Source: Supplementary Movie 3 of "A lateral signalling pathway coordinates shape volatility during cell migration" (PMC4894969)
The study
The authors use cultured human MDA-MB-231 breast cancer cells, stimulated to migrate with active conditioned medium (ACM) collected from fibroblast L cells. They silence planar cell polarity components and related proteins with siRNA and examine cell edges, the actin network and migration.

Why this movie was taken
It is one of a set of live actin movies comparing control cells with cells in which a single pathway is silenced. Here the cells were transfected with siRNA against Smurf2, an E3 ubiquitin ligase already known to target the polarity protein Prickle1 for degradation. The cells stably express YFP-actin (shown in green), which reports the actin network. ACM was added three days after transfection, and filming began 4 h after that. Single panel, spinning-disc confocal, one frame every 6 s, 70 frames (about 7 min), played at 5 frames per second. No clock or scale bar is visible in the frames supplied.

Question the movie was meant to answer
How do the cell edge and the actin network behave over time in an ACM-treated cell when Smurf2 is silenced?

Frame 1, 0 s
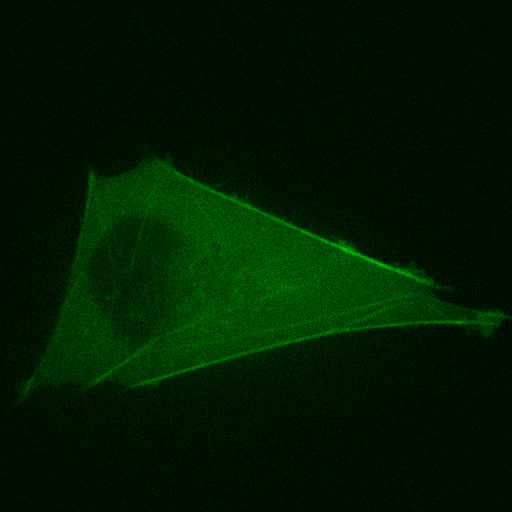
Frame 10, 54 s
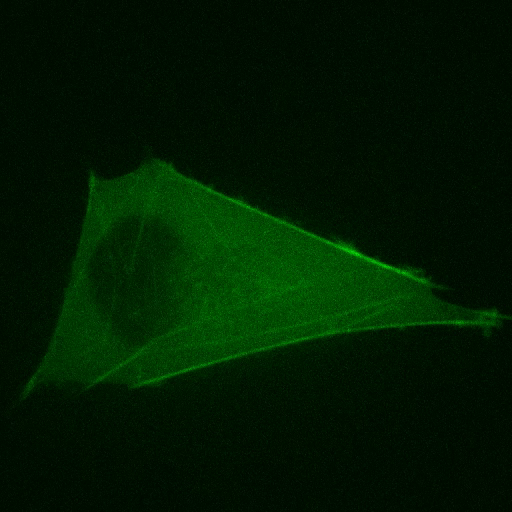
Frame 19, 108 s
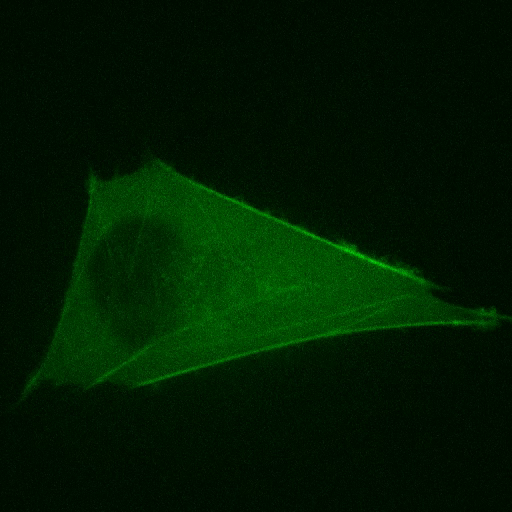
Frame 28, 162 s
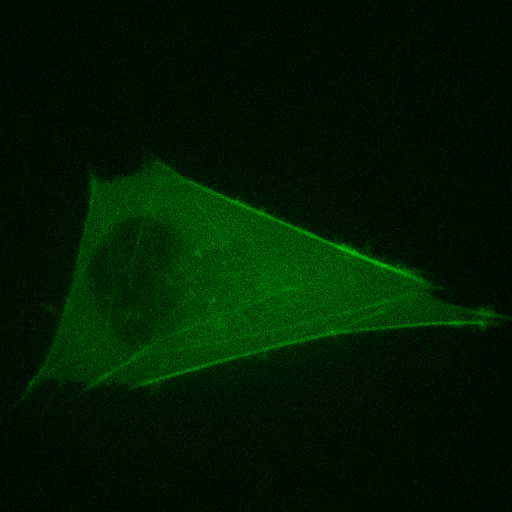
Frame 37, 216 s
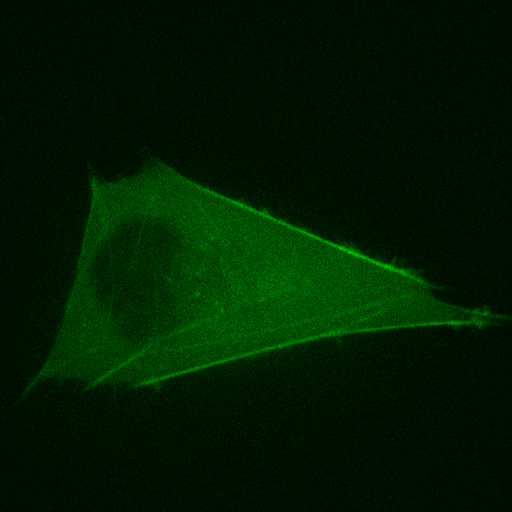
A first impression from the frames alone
Ruffles and spikes repeatedly grow directly outside a persistent contractile-looking cable, mainly on one of the two long edges. Seen: both long edges carry a bright cable, but the upper one, especially its tapered third, keeps making ruffles or spikes while the lower one shows only a few low tufts; the cable under the ruffles stays continuous. Established: taut myosin-rich edge bundles usually mark non-protrusive edge. Inference: here the two actin systems share an edge rather than occupying separate edges, and something other than the cable makes the two sides differ. This would fit misplaced polarity cues after Smurf2 loss, but ruffling could also be dorsal membrane folding beyond the cable.

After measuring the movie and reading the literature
Ruffles outside edge cables after Smurf2 knockdown
In the one filmed breast cancer cell with Smurf2 silenced, described as having no protrusive activity, tiny ruffles and spikes keep appearing just outside unbroken actin cables, at first mainly on one long side and by the end of seven minutes about equally on both.

The tests that would settle the mechanism could not be run: there is one siSmurf2 cell, one optical plane and only actin is labelled. What follows is a description of that cell.

The paper argues that Smurf2 loss expands lateral, Prickle1-based signalling, and describes such cells as static with no protrusive activity. This cell does lack broad lamellipodia, but 2 of 2 long edges make small ruffles and spikes outside a continuous actin cable. They reach up to about 1.5-1.9 um from the cable centre; completed runs last a median of 48 s on the upper edge and 30 s on the lower. In projection, the two actin structures share an edge, as the first reader said.

The side preference is real early but does not last. With haze subtracted, upper-edge occupancy stays near 0.25, while the lower climbs from 0.04 to 0.23. The difference is +0.20 (0.04 to 0.38) in the first third and +0.01 (-0.16 to 0.19) in the last. Onsets are scattered along the lower edge, cable width is nearly constant and internal fibres stay sharp, which argues against one focus jump; but lower-edge haze also rises, so slow drift may add to the effect.

The lower cable persists and brightens while ruffling begins, so a cable alone does not keep an edge quiet here. That part of the interpretation is supported. The proposed link to misplaced cues after Smurf2 loss is not. Ruffles outside cables also occur in 2 of 2 other knockdown cells, siPk1 and siArhgap21/23, which reduce lateral signalling. They are larger on the analysed siPk1 cable and on one of two siArhgap21/23 cables; the other is comparatively quiet in time. The control cell cannot decide the matter: none of its 4 sampled segments has a resolved cable, two are nearly smooth, and two vary as much as the siSmurf2 edges after normalisation.

The best reading is ordinary residual ruffling at edges bearing peripheral bundles. Protrusive actin outside concave bundles is known. Dorsal folds seen past the cable remain a serious alternative, and contraction is inferred only.

The source paper does not report these ruffles in what I read. Its kymographs for this cell sample a tip and a corner, Fig. 7 and Supplementary Fig. 1 give shape, migration and knockdown data only, and Fig. 1d leaves about 15% cortactin-positive edge. The modest result: in this one cell protrusion is reduced, not absent.

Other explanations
1. Dorsal or unattached folds projecting past the cable: about 0.4, overlapping the best reading. For: short, faint, no sustained edge advance from individual tufts. Not separable in one plane.
2. Membrane slack from retraction or cable shortening: about 0.15. For: the distal end appears to draw in and upper cable marks move 7-22 px toward the taper. Against: the lower edge begins ruffling while moving outward about 2-4 px; mark tracking is weak (correlations down to 0.22 upper, 0.08 lower).
3. Misplaced polarity cues due to Smurf2 loss: about 0.1. For: a real early side difference. Against: it is gone by frames 47-70, and the overlap occurs in 2 of 2 other knockdowns. A moving cue would survive this argument; untestable without Prickle1 imaging.
4. Focus drift revealing old folds on the lower edge: about 0.1. For: haze rises 1.25 to 3.63 counts. Against: scattered onsets, haze-corrected rise persists, cable width and fibre contrast kept.
5. Incomplete knockdown in this cell: about 0.15. Smurf2 mRNA falls to roughly 0.2 of control in bulk (Supplementary Fig. 1c); this cell was not measured.

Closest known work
Nearest opened paper: PMC3396643 (opened in part), REF52 cells: concave actin bundles form from filopodial roots at the base of lamellipodia, so protrusive actin lies outside an edge bundle. Same: the arrangement. Different: recovery from blebbistatin, bundles move inward and form from the protrusions; no Smurf2. PMC4484447 (opened in part): Synaptopodin-2 in PC3 cells gives peripheral actin fibres together with Arp2/3-dependent lamellipodia that change direction; differs in gene, cell and edge type. PMC4154384 (opened in part): Smurf2 silencing lowers breast cancer cell migration; no edge actin dynamics in passages returned. PMC4894969 (source, opened): same cell, no long-edge ruffles described. PMC11507850 and PMC8042924 (not opened; abstracts): spike-and-veil and Rac1-driven ruffles. Left as new: only that this 1 siSmurf2 cell retains small long-edge ruffles and that one edge goes from nearly quiet to active within 7 min.

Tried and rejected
First traces missed the edges. A raw outside-band mean showed no side difference (upper 18.0, lower 17.3 counts): it mixes haze with ruffles, so haze-subtracted measures were used. Upper trace trimmed at the taper after; its origin also leaves the cable late (event at s 0-18, frames 60-70), so the first 20 px were dropped in a check. 'Lower exceeds upper late' withdrawn after haze correction. Absolute thresholds: control segments score as high as siSmurf2 (CtUL about 0.6, CtLL 0.55 early); that cell is about three times brighter with a halo. Normalised to interior, CtUR and CtLL fall to 0.00-0.04 at threshold 0.1, but CtLR is 0.12-0.31 and CtUL 0.15-0.28. The control contrast is weak. Traces PkTop, PkL1 and ArLR were unreliable and not used; ArL1 was shortened. Cable-mark motion as proof of contraction rejected. Bootstrap intervals treat blocks of one cell as units and do not generalise to cells.

